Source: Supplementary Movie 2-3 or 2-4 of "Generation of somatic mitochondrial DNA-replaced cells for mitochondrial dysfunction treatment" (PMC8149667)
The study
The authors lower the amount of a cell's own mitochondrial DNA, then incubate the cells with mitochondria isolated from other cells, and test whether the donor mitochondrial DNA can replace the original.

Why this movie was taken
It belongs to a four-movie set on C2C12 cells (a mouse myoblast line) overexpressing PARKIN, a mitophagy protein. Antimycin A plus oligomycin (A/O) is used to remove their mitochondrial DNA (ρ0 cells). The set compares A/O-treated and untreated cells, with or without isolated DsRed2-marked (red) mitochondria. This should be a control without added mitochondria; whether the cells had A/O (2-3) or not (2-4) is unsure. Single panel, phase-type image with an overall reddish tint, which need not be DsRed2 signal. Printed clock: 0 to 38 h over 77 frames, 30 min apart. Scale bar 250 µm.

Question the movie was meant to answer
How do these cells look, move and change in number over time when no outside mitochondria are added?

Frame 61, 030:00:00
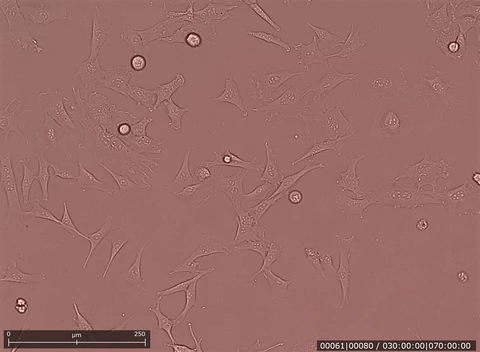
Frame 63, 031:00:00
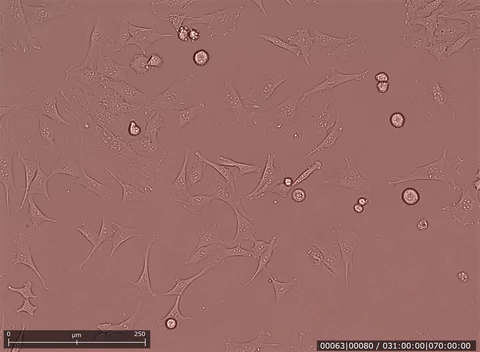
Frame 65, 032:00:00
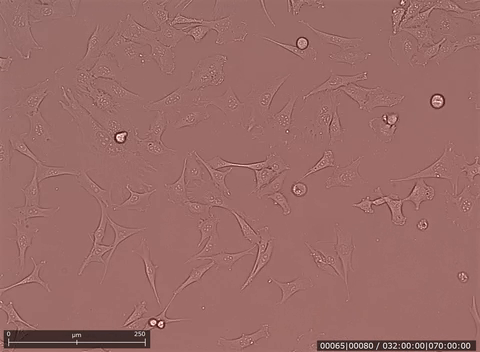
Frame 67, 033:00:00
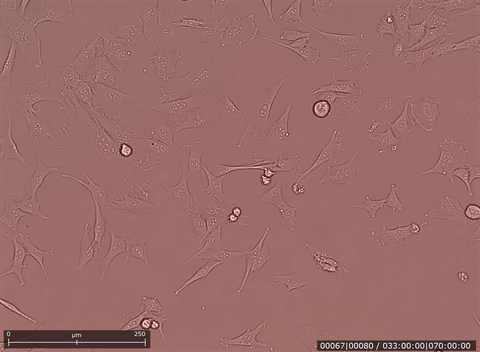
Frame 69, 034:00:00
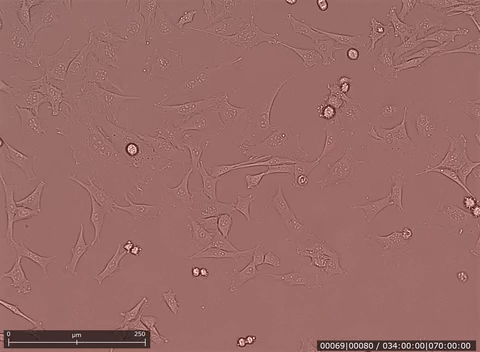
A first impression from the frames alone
A daughter that never re-spreads ends inside the outline of a rounding neighbour. In the frames, one daughter stays refractile from about 29.5 h, repeatedly putting out and withdrawing a short protrusion (clear at 31-33 h and 35 h). It lies on a broad flat cell for hours. Between 37.5 and 38 h that cell rounds, leaving a knobbed stalk, and a body of about 17 µm then sits concentrically within an outline of about 34 µm. Known from other work: mitotic rounding can drive cell-in-cell entry in human epithelial cells. Inference: the same might happen in a myoblast, with a poorly attached sister as the inner cell. Stacking of one cell on another looks the same in phase contrast, and the movie stops at this frame.

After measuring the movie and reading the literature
Round myoblast ends inside a rounding neighbour's outline
In one event, seen only in the last frame, a mouse myoblast that had stayed round for about eight hours appears centred within the outline of a larger neighbour that has apparently just rounded up, and the flat image cannot say whether it was swallowed or sits on top.

First, what cannot be settled: this is one event in one frame, the last, without depth, membrane label or aftermath. Enclosure, mitosis of the outer cell and the state of the inner cell are all untested.

In this control of dividing myoblasts, a cell rounds at 28.5 h and shows two daughters at 29 h. One refractile body near that spot is then visible in all 17 frames from 29.5 to 37.5 h. Staying round so long is uncommon: 126 of 142 round-body tracks last one or two frames and 3 of 142 last eight or more. The automatic linker broke this very track, so its identity as the daughter is by eye, and long tracks are undercounted. The body makes a short knob at 31-32.5 h and 35 h, remains bright, and measures 18-20 µm early and 21.9 µm late. That suggests a living cell but does not prove it.

At 37.5 h it overlies a thin, tailed cell. At 38 h two nested rims are present, 19.2 and 31.0 µm, with centres 2 µm apart, and a knobbed stalk joins the outer rim. The reader's observation is therefore confirmed. That the flat cell rounded is clear by eye; texture agrees in the tail, leans that way below the body, and disagrees to the left.

Enclosure and stacking predict nearly the same image. A cell that rounds toward a point beneath a resting body would centre it. The outer outline exceeds the largest of 61 isolated round cells (30.1 µm) by only one measuring step, so size hardly helps. Cell-over-cell and crater-seated pairs are documented. Ballooning of one cell is less likely because the stalk joins the outer rim, though the inner body does look smaller at that moment. I put stacking at 45%, enclosure at 35%, ballooning at 15% and earlier internalisation at 5%.

No second case was found in this movie or 0 of 3 sister C2C12 movies, but the search recovered only 15 of 24 implants, so rarity is roughly supported at best.

The paper discusses engulfment of mitochondria only; Fig. 4i gives low-power stills and supplement 13 only names conditions. Mitotic outer cells holding dead cells are already shown by z-stack, daughters entering neighbours are known, and C2C12 engulf dead cells. What would be left as new is a long-round myoblast daughter enclosed by a rounding neighbour. Frames after 38 h, if kept (the methods give 144 h), could decide it.

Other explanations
(1) Partial or full enclosure by the rounding cell, about 35%. For: centres 2 µm apart; outer rim complete; stalk joins the OUTER rim; a nucleus beside the body at 36.5 h has no other owner in frame 77 (by eye, and equally expected under stacking). Size helps little: outer 31.0 µm against a maximum of 30.1 in 61 isolated round bodies (median 22.8), one measuring step. Against: one frame, no depth, no aftermath. (2) One cell ballooning, a giant bleb around a condensing body, about 15%. For: inner median drops 21.9 to 19.2 µm as the outer rim appears; the body made knobs earlier. Against: stalk joins the outer rim near the former tail; simultaneous flat-cell loss would be coincidence. (3) Internalised hours earlier with the host rounding later, about 5%. For: PMC5624876 describes hosts flat then round and short inner-cell protrusions. Against: no visible vacuole; the body shifts over flat cells. Splice or compression artefact: negligible, neighbours are continuous.

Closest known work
Nearest: PMC7864402 (opened): human mesenchymal and epithelial normal lines engulf dead neighbours in all cycle phases; a mitotic OUTER cell enclosing a dead cell was shown by z-stack. Same: rounded outer cell. Differs: added heat-killed inner cells; low mesenchymal rates. Left as new, if enclosure were real: a daughter from the same culture, round for 8 h, in mouse myoblasts. PMC5505699 (opened): daughters enter adherent epithelial neighbours during or soon after mitosis; here about 8.5 h pass and the outer cell rounds. PMC9816111 (opened): cell-in-cell within mitotic Pals1-mutant neural progenitors. PMC5624876 (opened): entotic hosts flat then round, human tumour lines. PMC10684882 (opened): C2C12 engulf dead thymocytes, and it states living C2C12 were earlier found to engulf apoptotic C2C12. PMC8534218 (opened): review. PMC6695441: abstract in search only.

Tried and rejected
Nested-ring topology detector missed the known case (rims touch), so its null is discarded. First texture test was too noisy; repeated with 320 control boxes, 1 of 3 usable boxes supports loss beyond control, 1 leans that way, 1 goes against; a fourth (fan-mid) is contaminated by the stalk. Area tracking merged the stalk. Automatic linking broke the focal track. Size argument weakened on recheck: the excess is one step, and the 29 h mother reads 26.5 µm by rim but 32 µm by filled area. A second long-lived round body (frames 47-77) dims by about frames 62-65, shrinks and is not ringed in 14 of 14 frames viewed.

